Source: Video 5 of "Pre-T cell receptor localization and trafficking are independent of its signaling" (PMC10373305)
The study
The authors express the complete preTCR or the αβTCR in non-immune human HEK293T cells, to study where these receptors go without the signaling normally present in T cells.

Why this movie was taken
It is one of a set pairing each receptor with an endosome marker. A HEK cell transiently expresses preTCR with GFP on the extracellular end of TCRβ (GFP channel not shown), plus mScarlet-RAB5A (early endosomes) and LAMP1-BFP (lysosomes). AF647-labeled anti-GFP nanobody is added to the medium at t = 0; it binds receptor exposed at the cell surface and cannot enter the cell unless bound to receptor. Live spinning-disk confocal, 37°C. Four panels, left to right: nanobody, RAB5A, LAMP1 (each grayscale), overlay (nanobody red, RAB5A green, LAMP1 blue). 60 frames; printed clock 00:01 to 01:00 "min". The methods state one image per minute, so this is probably hours:minutes, but the caption says 1 frame/s, so the interval is uncertain. Scale bar 10 µm.

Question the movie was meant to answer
Where is the nanobody signal over time, and does it overlap with RAB5A or LAMP1?

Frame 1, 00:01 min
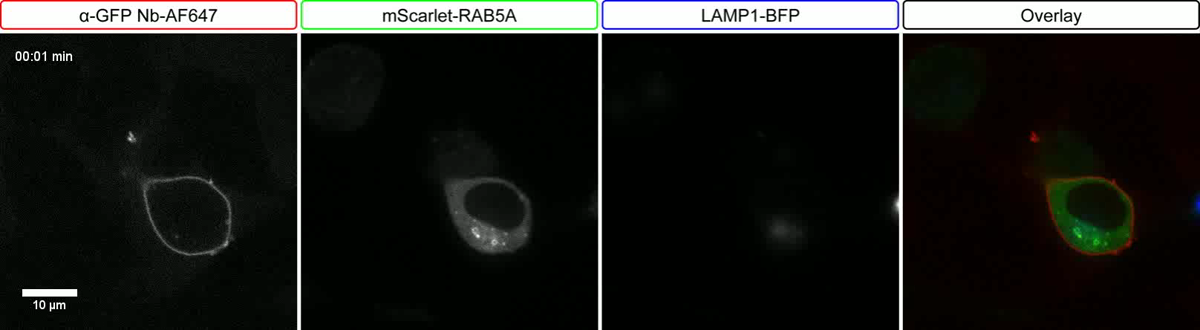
The preTCR pairs TCRβ with the invariant pTα chain and the CD3 subunits, and here it sits in a HEK cell that lacks the T-cell signaling machinery, so its movements should mostly reflect constitutive trafficking. Surface receptors are generally internalized in small vesicles that fuse with RAB5-positive early endosomes, where cargo is either recycled to the plasma membrane or sent on to LAMP1-positive lysosomes. The nanobody tags only receptor whose GFP faces the medium, so any signal that later appears inside marks receptor that was once at the surface.

At this first time point the preTCR has reached the surface, and the nanobody has already bound it, outlining the cell in a nearly continuous ring with brighter spots at small surface protrusions. The interior is almost free of nanobody, apart from perhaps a few faint specks, so little labeled receptor has been internalized yet. RAB5A is largely diffuse in the cytoplasm and excluded from the nucleus, but it also coats a cluster of bright endosomes beside the nucleus. Some are ring-shaped, probably enlarged by RAB5A overexpression. LAMP1 gives only a hazy juxtanuclear patch in the same region, so individual lysosomes are not resolved. Neither compartment yet shows clear nanobody overlap.

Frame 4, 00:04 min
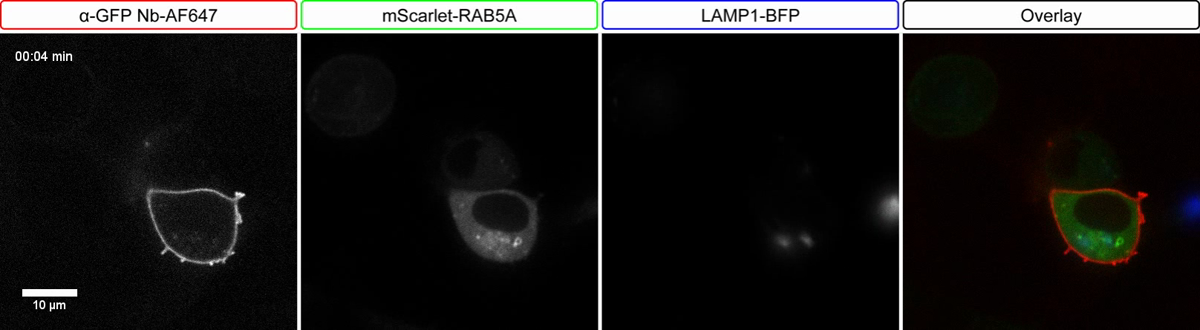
The preTCR is still mostly at the plasma membrane, but the first internalized receptor is probably now reaching the endosome-rich cytoplasm beside the nucleus. Faint nanobody specks there are easier to see than at the start, while the surface ring is over half again as bright as at 00:01. Continued nanobody binding to exposed GFP would explain the brighter ring, and delivery of new receptor could add to it. The specks are too dim to assign to RAB5A or LAMP1 compartments.

The membrane also extends more short, receptor-covered spikes along its free edges, probably actin-based filopodia or microvilli, with few on the side facing the neighbouring cell. Some may simply have come into focus, since the neighbour's nucleus also became visible.

RAB5A endosomes rearrange within their cluster, and one large ring persists over the last two time points without obvious nanobody inside. LAMP1 resolves into two juxtanuclear groups, probably lysosome clusters, already at 00:02. The earlier haze was mostly coarse image encoding, because RAB5A rings were sharp at the same moment, so lysosomes need not have divided or moved.

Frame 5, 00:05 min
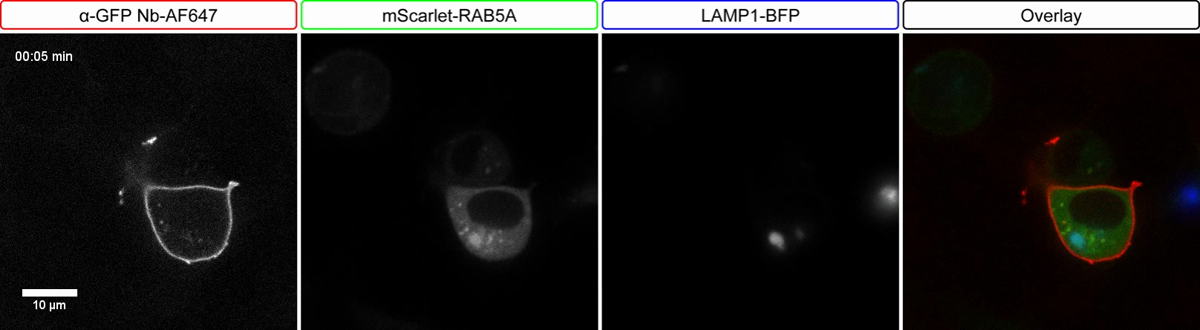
Some internalized preTCR has now probably entered early endosomes. The nanobody specks are sharper and lie in the cytoplasm between the nucleus and the plasma membrane. A few coincide with RAB5A spots in the overlay, most clearly on the side where small RAB5A endosomes line up near the membrane. This is the first plausible RAB5A overlap, though each speck is near the resolution limit and could be a chance neighbour. The LAMP1 cluster shows no clear nanobody, and most receptor remains in the surface ring.

The large RAB5A ring is gone, most of the surface spikes are missing, and one LAMP1 group is brighter while the other has dimmed. Such simultaneous changes suggest a shift in focal plane, so they do not show endosome fusion, spike retraction or lysosome growth. The bright nanobody patch along the neighbour's outer edge, visible at 00:01–00:02 and dim since, is sharp again, with smaller patches to one side. A faint nanobody haze joins this region to the cell corner, so the patches are probably receptor-bearing protrusions or membrane fragments partly outside the focal plane.

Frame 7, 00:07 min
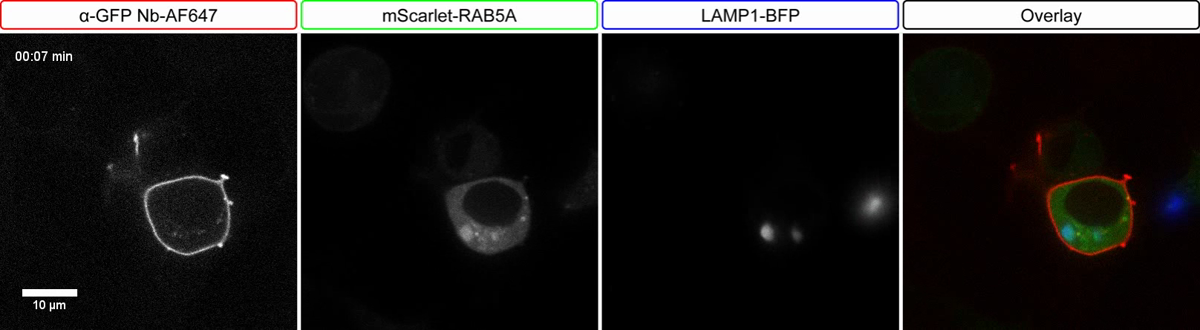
Endocytosis appears to keep delivering surface-labeled preTCR to early endosomes. A few dim nanobody specks are still present in the cytoplasm beneath the nucleus, and some again coincide with RAB5A spots, now mostly on the opposite side of the cell from those at 00:05. This recurring overlap in different places makes chance alignment less likely, although the individual vesicles cannot be followed from one image to the next. Most receptor remains in the plasma membrane.

The larger LAMP1 group coincides with a bright RAB5A patch but shows no matching nanobody, so delivery of labeled receptor to lysosomes is not evident. That marker overlap probably reflects tightly packed or hybrid endosomes: equally LAMP1-bright lysosomes of a nearby cell carry far less RAB5A signal, so signal bleed-through can explain only a minor part. Some specks lie close to the smaller LAMP1 group, too close to assign confidently.

At one corner of the cell, the receptor-coated membrane forms a branched tuft at 00:06, then only short spikes remain, consistent with actin-driven protrusion turnover. The edge facing the neighbour bows outward as the nuclear profile enlarges, through slight rounding or refocusing.

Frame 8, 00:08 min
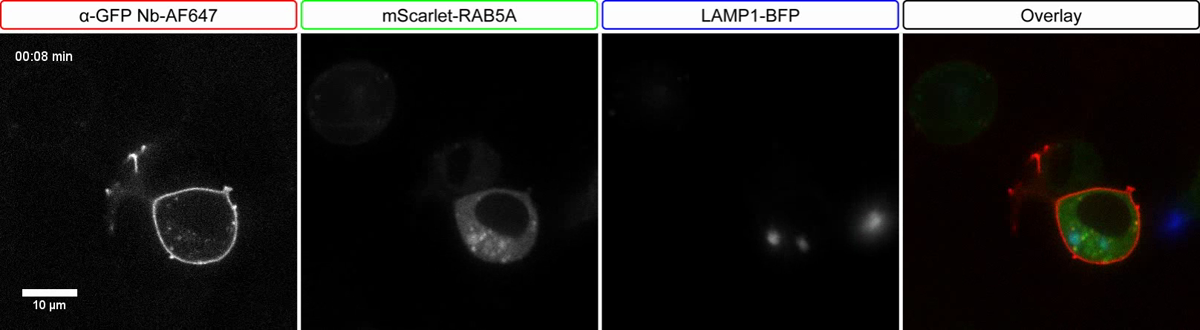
Labeled preTCR now occupies more of the early endosome population, consistent with constitutive endocytosis continuing without T-cell signaling. Nanobody specks are more numerous in the cytoplasm beneath the nucleus, and several coincide with RAB5A spots. Another double-positive spot lies just inside the plasma membrane on the free side, near where one was seen at 00:07, and may be a recently formed early endosome. RAB5A endosomes also stand out more sharply from the diffuse cytosolic pool, so part of the apparent increase could come from a focal shift. Most receptor is still in the surface ring.

Several double-positive spots surround the larger LAMP1 group, but its centre still lacks obvious nanobody. Receptor-bearing early endosomes therefore lie close to lysosomes without clear evidence of delivery. The LAMP1 group looks smaller and dimmer, probably through refocusing.

Beyond the neighbour, the straight receptor-coated process now appears branched, through protrusion movement or a different optical section.

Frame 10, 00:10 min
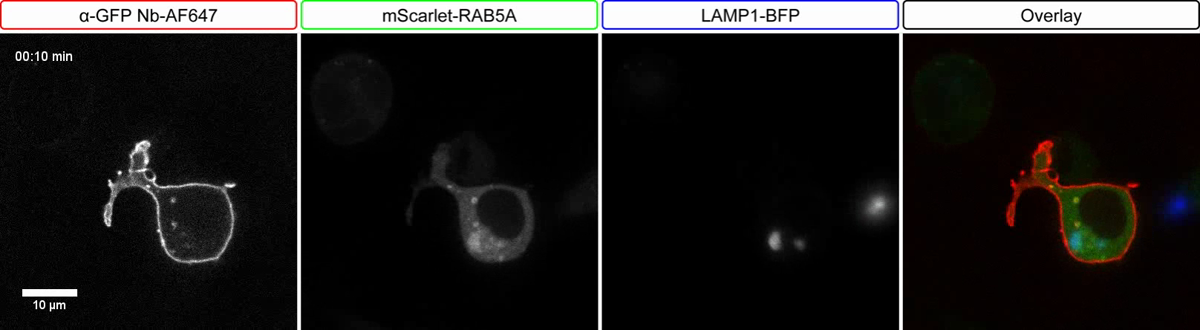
The preTCR-expressing cell is joined to a broad, branched process that reaches around the neighbour. By 00:10 receptor-rich membrane outlines it, and diffuse RAB5A runs continuously through its neck. This corrects my earlier reading: the patches beyond the neighbour belong largely to this cell and are not separate fragments. Its blurred outline at 00:08 suggests that the process already existed and mainly entered the focal plane, though cytoskeletal remodelling may also have drawn the cell corner into the neck. A small receptor-lined ring at its base lacks RAB5A, so it may be a membrane fold around extracellular space.

Internalized receptor now gives the strongest evidence yet for early endosomes: two larger nanobody spots beside the nucleus match RAB5A spots, with another at the neck. Endosome fusion or cargo accumulation could produce them, but they were not evident at 00:09, so refocusing or movement into the plane is also possible. The finer specks beneath the nucleus are fewer. LAMP1 clusters still lack clear nanobody, and most receptor stays at the surface.

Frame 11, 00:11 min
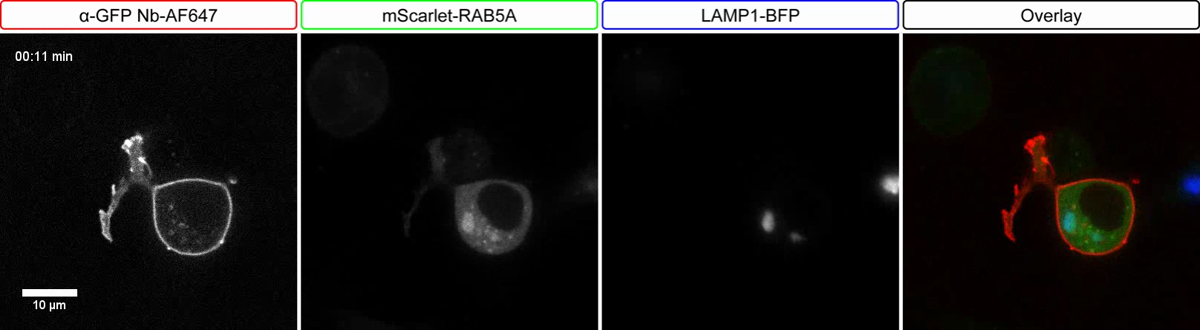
Internalized preTCR is again spread through many small early endosomes. Fine nanobody specks have reappeared in the cytoplasm beneath the nucleus, and several coincide with RAB5A spots there and near the lower membrane. Of the two larger double-positive spots beside the nucleus, the one nearer the neck is no longer visible, and a dimmer one remains above the larger LAMP1 group. The endosomes could have moved toward the juxtanuclear cluster or split, but a one-image change fits vesicles leaving the plane equally well.

A continuous receptor-lined membrane now closes the cell body where the neck opened. The process beyond it shows hazy nanobody across its width and only faint RAB5A, as expected if the section grazes its membrane, so this is probably refocusing or neck movement and not severing. The small ring at its base is now a thin curved strand, consistent with a membrane fold.

The larger LAMP1 group still lacks distinct nanobody; specks near the smaller one remain ambiguous. Most receptor stays at the surface.

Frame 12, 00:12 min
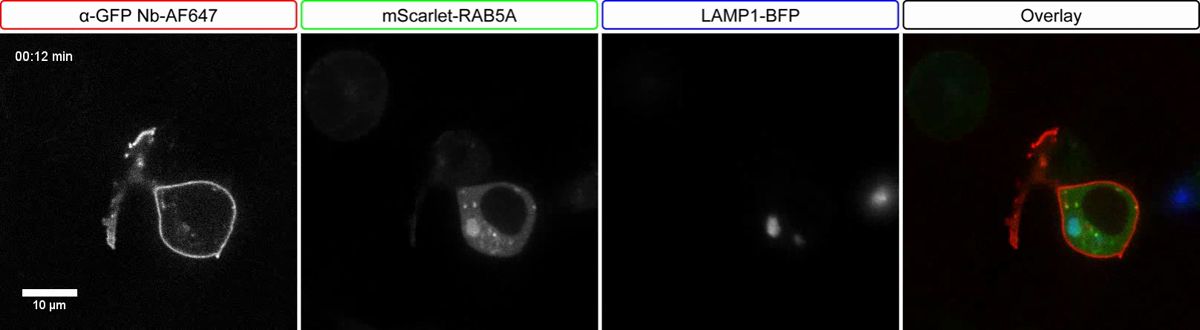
Internalized preTCR continues to occupy early endosomes, now also in thin cytoplasm far from the juxtanuclear cluster. Small spots positive for nanobody and RAB5A lie just inside the membrane on the neck side, between the nucleus and the upper membrane, and along the opposite edge. The peripheral ones may be newly formed endosomes, although those touching the surface ring could simply overlap with its signal. Another RAB5A spot beside the nucleus carries little nanobody, so early endosomes are unevenly loaded with labeled receptor.

Between the larger LAMP1 group and the nucleus, a small nanobody patch remains from 00:11 with relatively little RAB5A. It could be receptor moving into recycling or later endosomes, but no marker here tests that. The LAMP1 group itself still lacks distinct nanobody.

The cell body is more pointed at the neck and at a receptor-covered spike on the lower edge, consistent with cortical tension between attachments, though refocusing may contribute: the process now shows mainly a thin outer membrane edge.

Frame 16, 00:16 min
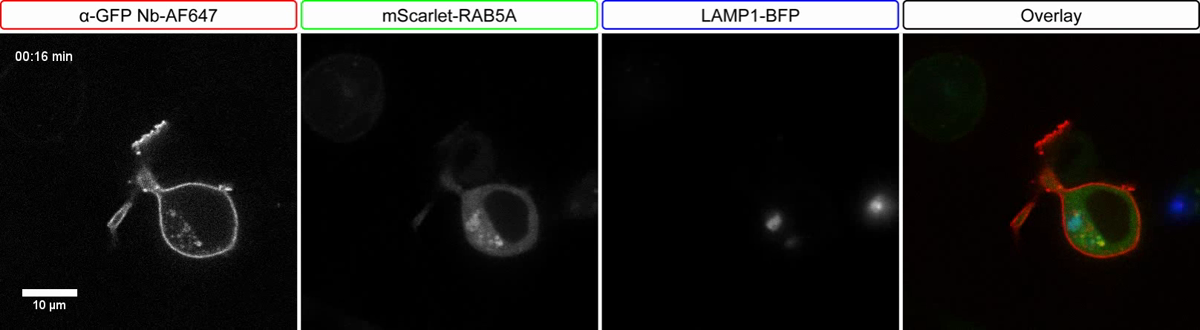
Internalized preTCR is accumulating in the cytoplasm between the nucleus and the neck-side membrane. Nanobody in the cytoplasm rises by about half between 00:12 and 00:16 while the surface ring stays steady, and it remains raised over three successive images, so sustained endocytosis explains it better than refocusing. The brightest spots carry RAB5A, including a cluster beneath the nucleus at 00:16. Many finer specks match RAB5A no better than nearby positions would, so only part of this pool can be assigned to early endosomes.

The organelles also begin to turn together. The two LAMP1 groups, almost side by side beneath the nucleus at 00:12, tilt toward a diagonal as the larger one shifts toward the neck. The nucleus or the microtubule array holding the organelles may be rotating, though neither is marked.

Some nanobody touches the larger LAMP1 group, mainly at its edge, and the brightest cluster lies near the smaller one. This is closer contact with lysosomes, without convincing delivery. Most receptor still lines the surface.

The process again joins the cell body through a narrow, receptor-lined neck, supporting the earlier view that it was not severed. A receptor-coated protrusion sharpens on the upper free edge as the lower spike disappears, consistent with protrusion turnover or refocusing.

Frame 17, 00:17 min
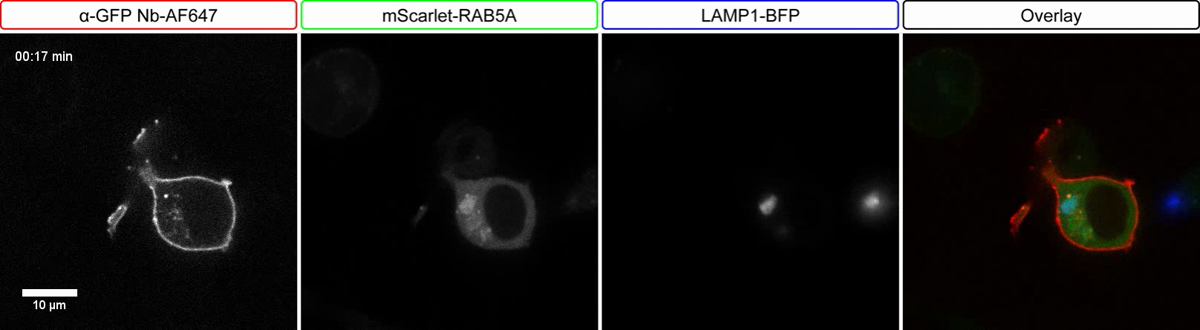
Labeled preTCR remains inside the cell, redistributed but not reduced. The brightest nanobody- and RAB5A-positive cluster beneath the nucleus is gone, leaving dimmer specks, while a compact nanobody spot with some RAB5A now stands out at the neck-side edge of the larger LAMP1 group. RAB5A spots and the smaller LAMP1 group dim together beneath the nucleus, so a focal shift probably explains the loss of that cluster. Total nanobody in the cytoplasm barely changes, which supports real accumulation even though individual clusters come and go.

The endosome–lysosome cluster swings further around the nucleus toward the neck, about 20° in this one image. RAB5A and LAMP1 shift together, so the organelles move as a connected group, probably with the nucleus or the microtubule array that holds them.

The new spot abuts the LAMP1 group without filling it, which fits an early endosome docked or packed beside lysosomes better than delivered cargo. Most receptor still lines the surface.

The cell body becomes more angular, with receptor-rich points at the upper and lower free corners, consistent with cortical tension between adhesions or refocusing. The neck stays connected, while less of the membrane along the neighbour's outer edge is in view.

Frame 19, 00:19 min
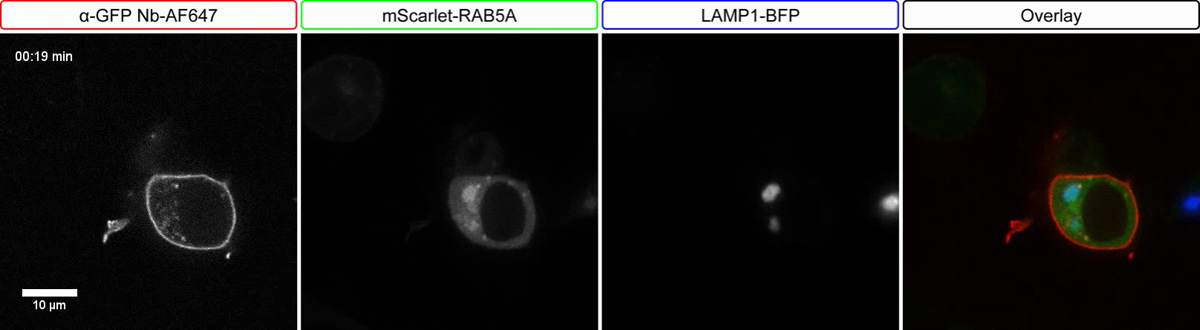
The endosomes and lysosomes have turned as a group around the nucleus, and labeled preTCR has moved with them. The two LAMP1 groups now lie one above the other between the nucleus and the neck-side membrane, about 40° further round than at 00:16, and the RAB5A-rich cytoplasm turns with them. Rotation of the nucleus and its attached microtubule array would explain this coordinated motion; focus alone would not.

Fine nanobody specks persist in this region. Two brighter spots at 00:19 also carry RAB5A: one at the nuclear-side edge of the larger LAMP1 group, the other near the lower membrane, beyond the smaller group. The compact spot on the larger group's neck side was already gone at 00:18, so a long-lived docked endosome is not supported. Both LAMP1 groups still lack matching nanobody inside, even though the smaller one has sharpened. RAB5A spots in the thin cytoplasm across the nucleus carry little nanobody, so loading remains uneven.

The cell body becomes smoother and rounder as the neck closes from view and its corner protrusions shrink, leaving a receptor-bright spot off the lower corner. Relaxed cortical tension and retraction could do this, but the larger nuclear profile, fading process and sharper lysosomes suggest refocusing contributes. Most receptor still lines the surface.

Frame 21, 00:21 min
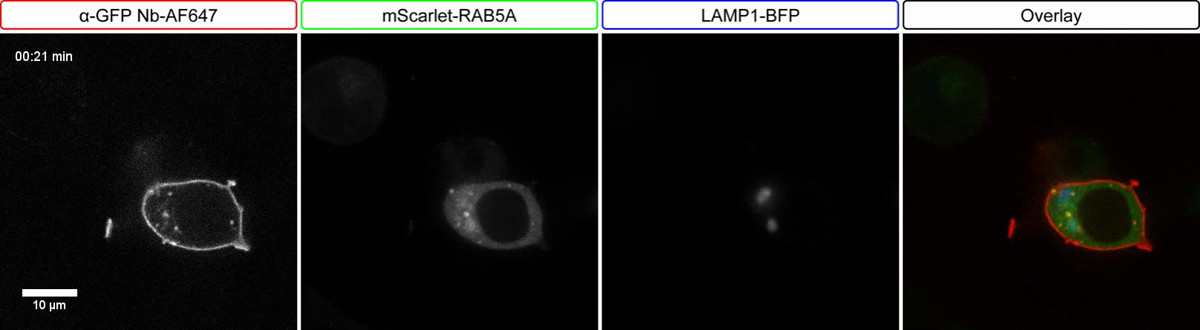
Labeled preTCR is now concentrated in fewer, brighter early endosomes, as expected if endocytosis continues and small endosomes fuse. At 00:21, compact nanobody spots match RAB5A between the two LAMP1 groups, at the larger group's nuclear edge and just inside the neck-side membrane. Another nanobody-rich spot, with some RAB5A, lies across the nucleus, so at least one endosome in that thin cytoplasm now carries receptor. The larger LAMP1 group dims and a neighbouring cell's lysosomes vanish together, so a focal shift could also have brought loaded endosomes into view.

A nanobody spot beside the smaller LAMP1 group at 00:20 and 00:21 has relatively little RAB5A. It could be receptor leaving early endosomes, but it abuts the lysosomes without filling them.

Receptor-coated protrusions reappear at both free corners. The lower one now reaches where the isolated spot lay, so my suggestion of retraction at 00:19 is weakened: its connection was probably out of plane. Most receptor still lines the surface.

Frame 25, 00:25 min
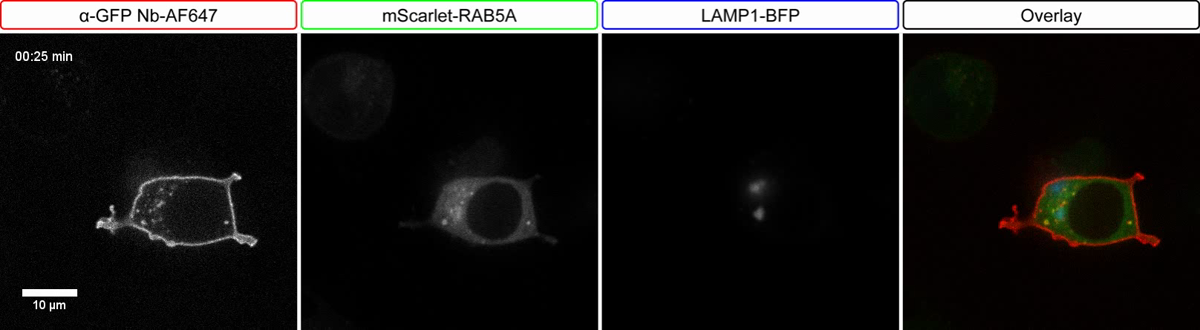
Labeled preTCR now occupies more, finer endosomes between the nucleus and the neck-side membrane, consistent with continued endocytosis. Nanobody in the cytoplasm rises by about a quarter between 00:22 and 00:25. Several specks match RAB5A, especially between the LAMP1 groups, and a larger double-positive spot appears near the neck at 00:25; others carry little RAB5A. This weakens my 00:21 suggestion of fusion into fewer, brighter endosomes. In the thin cytoplasm across the nucleus, a double-positive spot lies near the lower membrane at 00:22, none is evident at 00:23 and 00:24, and one is present again at 00:25, so plane changes or movement still limit counting.

Receptor-bearing early endosomes repeatedly touch LAMP1, including a bright one at the larger group's nuclear edge at 00:24, but neither group fills with nanobody. Lysosomal delivery remains unconvincing.

The isolated receptor-bright patch beyond the neck rejoins the cell at 00:25 through a tapering stalk containing faint RAB5A, so it was probably a process linked out of plane. The lower free-corner protrusion also broadens and lengthens, and the cell becomes angular. Actin-driven extension and tension between attachments could explain this, with refocusing contributing. Most receptor still lines the surface.

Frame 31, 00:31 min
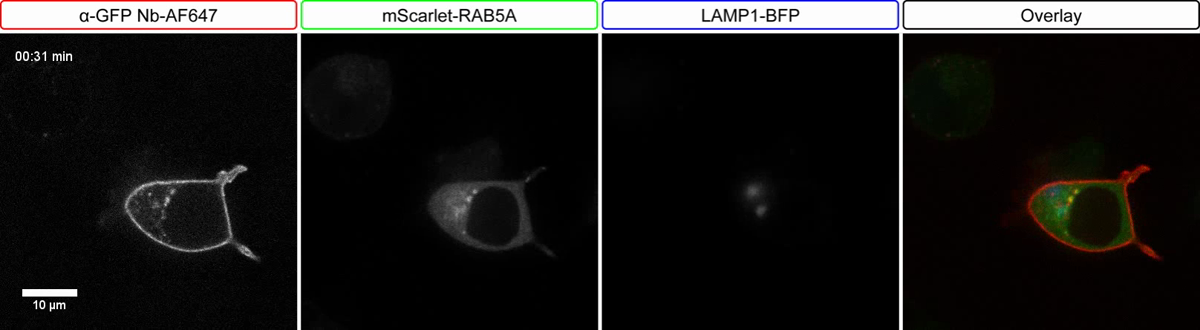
Labeled preTCR continues to load early endosomes, and some may now be reaching lysosomes. By 00:30 several bright nanobody spots line the nuclear edge between the LAMP1 groups, and at 00:31 the brightest still carry RAB5A. Inward transport and clustering or fusion of endosomes would explain this, although the spots are much less evident at 00:29, so refocusing may contribute.

A small nanobody spot lies within the larger LAMP1 group at 00:27, 00:28, 00:30 and 00:31. It has some RAB5A at 00:27 but little in the later images. This recurrence is the best hint yet of lysosomal delivery, because an early endosome packed among lysosomes should carry RAB5A. The spot changes position within the group, so it may be several vesicles passing over unresolved lysosomes. Most receptor still lines the surface.

The process on the neck side repeatedly separates and rejoins in this section, then disappears at 00:31, leaving a smooth, rounded end. Retraction or a focal shift could do this. The free-corner protrusions persist, and the upper one lengthens from 00:29 to 00:31, probably through actin-driven extension while the corners remain anchored.

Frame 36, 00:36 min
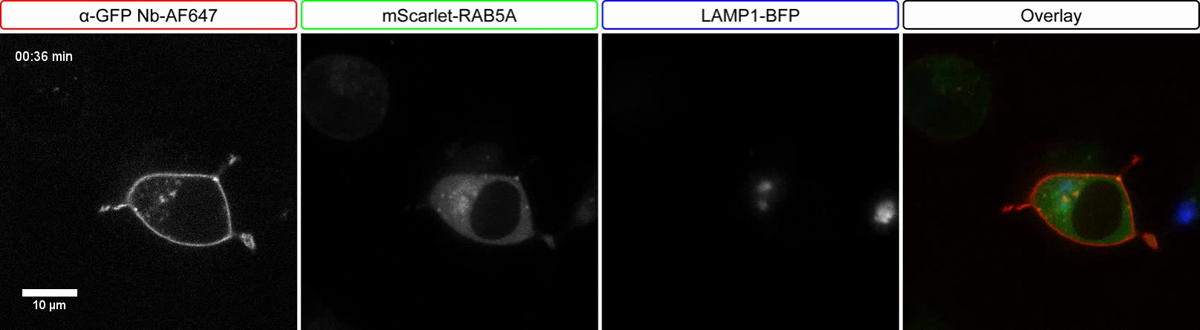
Labeled preTCR keeps appearing in early endosomes, and my 00:31 hint of lysosomal delivery is weakened. The larger LAMP1 group is bright and compact from 00:33 to 00:35, yet no bright nanobody spot lies within it and the group holds less nanobody than the cytoplasm around it; the earlier spot may have been a vesicle passing alongside. At 00:34 two large nanobody spots carry RAB5A, strongly on the neck side of the smaller LAMP1 group and weakly at the upper nuclear edge. A bright spot remains at the upper nuclear edge at 00:35 with little RAB5A, and at 00:36 several double-positive spots lie between the LAMP1 groups. If the 00:35 spot is the same vesicle, it could be losing RAB5A as it matures or recycles, but replacement by another vesicle or plane changes could explain this.

A spot positive for nanobody and RAB5A stays at the base of the upper free-corner protrusion from 00:33 to 00:36, possibly an endosome held near active membrane, though it touches the surface signal.

The neck-side process returns by 00:33 as a thin receptor-coated strand, so complete retraction at 00:31 is unlikely. A LAMP1-bright structure, probably another cell's lysosomes, enters nearby without obvious nanobody. Most receptor still lines the surface.

